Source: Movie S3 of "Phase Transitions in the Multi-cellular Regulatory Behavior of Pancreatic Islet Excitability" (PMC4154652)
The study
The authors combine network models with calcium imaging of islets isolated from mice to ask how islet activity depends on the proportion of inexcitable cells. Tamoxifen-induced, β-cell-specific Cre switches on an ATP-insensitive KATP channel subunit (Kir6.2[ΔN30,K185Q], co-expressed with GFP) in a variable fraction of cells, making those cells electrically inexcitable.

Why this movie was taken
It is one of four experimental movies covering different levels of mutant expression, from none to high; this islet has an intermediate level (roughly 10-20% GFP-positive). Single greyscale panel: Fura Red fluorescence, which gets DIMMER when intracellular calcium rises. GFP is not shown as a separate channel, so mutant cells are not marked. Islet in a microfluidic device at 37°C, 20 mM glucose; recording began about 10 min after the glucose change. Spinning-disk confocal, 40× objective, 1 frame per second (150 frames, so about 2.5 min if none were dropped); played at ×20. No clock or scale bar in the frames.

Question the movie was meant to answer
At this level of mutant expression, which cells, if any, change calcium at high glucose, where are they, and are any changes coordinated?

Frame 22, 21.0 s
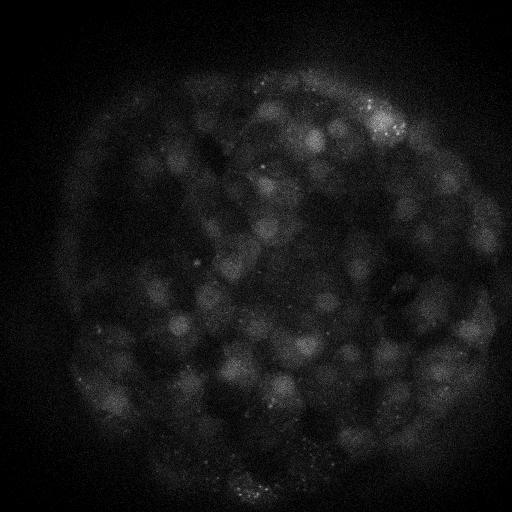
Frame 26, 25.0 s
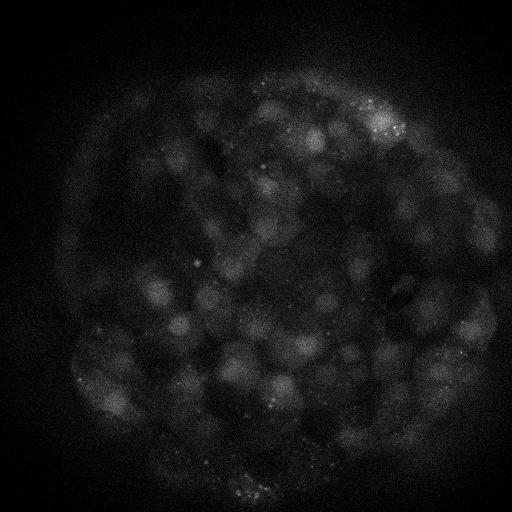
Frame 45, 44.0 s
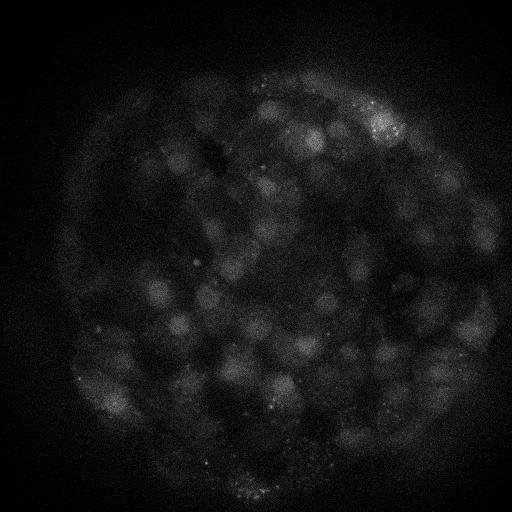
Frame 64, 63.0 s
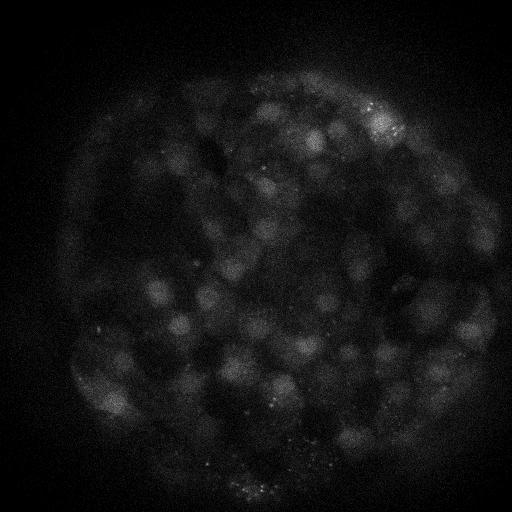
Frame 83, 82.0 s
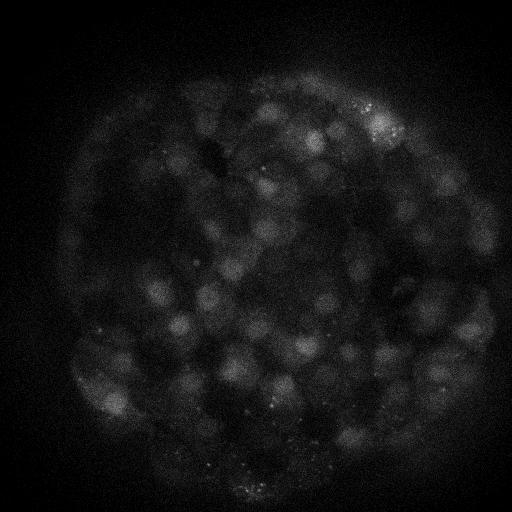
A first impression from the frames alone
Fast volleys may follow a repeatable route that differs from the slow calcium front. Per the notes, both volleys visit regions in the same broad order: rim pair below the dark area (50-51 s; 131-132 s), interior and opposite rim (52-54 s; 135-136 s), then the edge of the dark area last (55-56 s; 137-138 s). In the first slow rise the cell at the lower edge of the dark area was among the early cells (19-21 s), before the opposite side (23-25 s). Inference: the slow front may follow a gradient in metabolism or excitability, while fast excitation follows the strongest connexin36 paths. The edge of the dark area would then be a poorly connected end of the fast route. With two volleys, chance agreement is possible.

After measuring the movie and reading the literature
Islet calcium flickers: fixed route not shown
In one mosaic mouse islet, two bursts of one- to two-second calcium flickers both include an early lower-left rim pair and only the second clearly ends at the edge of the dark area, so a repeatable fast route separate from the slow rise is not established.

The tests that would settle this claim, many cycles and a map of mutant cells and gap junctions, cannot be run on one islet with two volleys. The order test that can be run did not support a fixed route cell by cell.

What is there is two layers of calcium activity. The slow layer is two whole-islet rises, about 93 frames apart. Both begin at the lower left, including the rim pair and part of the dark-area edge, and reach the right and top later. This order repeats in 47 of 61 regions with usable fits (rho 0.68).

The fast layer is brief transients in single cells or small groups. They are real: none crosses threshold between the rises, against 1.6 per frame during them. They cluster beyond shuffled trains, strongly in the second rise, marginally in the first (p=0.042).

Both volleys occur at the stated frames. The rim pair is early in 2 of 2, at frames 51-52 and 132-133, but it is not alone: three other regions share frame 51, and one fires at 131. In volley 2, central and right cells follow at 136-137 and 3 of 3 detected dark-edge regions fire at 139, when one rim cell also fires again. In volley 1 only 1 of 4 dark-edge regions fires solely after the right-hand cells; two tie with them and one fires both at the start and near the end.

Only 9 of 61 regions take part in both volleys at the main threshold. Their order agrees weakly (rho 0.29; 0.45 and 0.33 at the other thresholds; p 0.09-0.25), and without the rim pair rho is 0.23 to -0.22. A fixed order with one-frame jitter would give above 0.9. Coarse clusters agree better in three of four grids, with five to seven clusters each. In the same cells the volleys do not follow the slow order (-0.21 to 0.12), but with another cell set volley 1 matches slow rise 1 at 0.43, as well as it matches volley 2.

I read this as compound activity in a weakly coupled islet: a slow front plus excitable local clusters with at most a biased order. That cause is inferred. The connexin-path idea is untested, and later dye-transfer work links synchrony more to intrinsic dynamics.

The source paper mentions clustered synchronisation without showing it and plots spiking traces, with no route. The nearest work separates slow and fast components in tissue slices and reports different spatial patterns. What is left as new is one inconclusive comparison in a mosaic islet.

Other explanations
1) Fixed fast route along strong Cx36 paths, separate from the slow front. For: 3 of 4 coarse grids; dark edge early in the slow rise, late in volley 2. Against: all three cell-level tests, 2 volleys only, gaps of 2-4 frames that look slow for direct gap-junction conduction (inference), and PMC10803032 found synchrony unrelated to gap-junction permeability. No coupling map: untested. About 10%.
2) Independent cluster oscillators, order agreement by chance. For: cells 21, 36, 39, 29 and rim cell 28 fire outside volleys; phase-1 clustering only p=0.042; few shared clusters. Against: phase-2 clustering (0 of 2000 shuffles). About 25%.
3) Non-beta cells giving part of the transients: untested, no marker. About 5% as the main cause.
4) Artefact: rejected for the transients (cell-shaped, sparse, dimming-biased, absent in frames 61-108). Weak whole-islet one-frame shifts (e.g. 48, 53, 57) do feed the reader's 'interior 52-54 s' signal.

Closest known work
Nearest: PMC8021717 (passages read). Same: slow and fast calcium components separated; fast waves directed, slow ones qualitatively different with shifts that change in time; comparison of the two wave types left beyond its scope. Differs: mouse tissue slices, not a mosaic islet; no cell-by-cell order comparison in the passages read. LEFT AS NEW: only a direct slow-versus-fast order comparison in a mosaic islet, which here is inconclusive.
PMC10027448 (passages read): cells ranked by order in 80-120 waves per islet; initiators are the most active cells. Differs: no mosaic.
PMC11820133 (passages read): peripheral slow-wave leaders, wave axis rotates.
PMC10803032 (passages read): synchrony follows intrinsic dynamics more than gap junctions.
PMC12709238 (passages read): spatial clusters of similar beta-cell activity.
PMC8118513 (passages read): simulated early and late cells.

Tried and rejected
Frame differences and drift. Brightened frames: dips hard to see without filtering. Rank tests at three thresholds, leave-one-out, and without the rim pair: not significant. Circular-shift null and fixed-order simulation. Tile correlations near 0.9 rejected as evidence because neighbouring tiles share one event; merged p is 0.019-0.26. Other window pairs also give large values from few clusters ('mid' events versus the volleys: -0.63 to -0.95), so large rho alone means little. Matching Fig 2B III to movie traces failed.

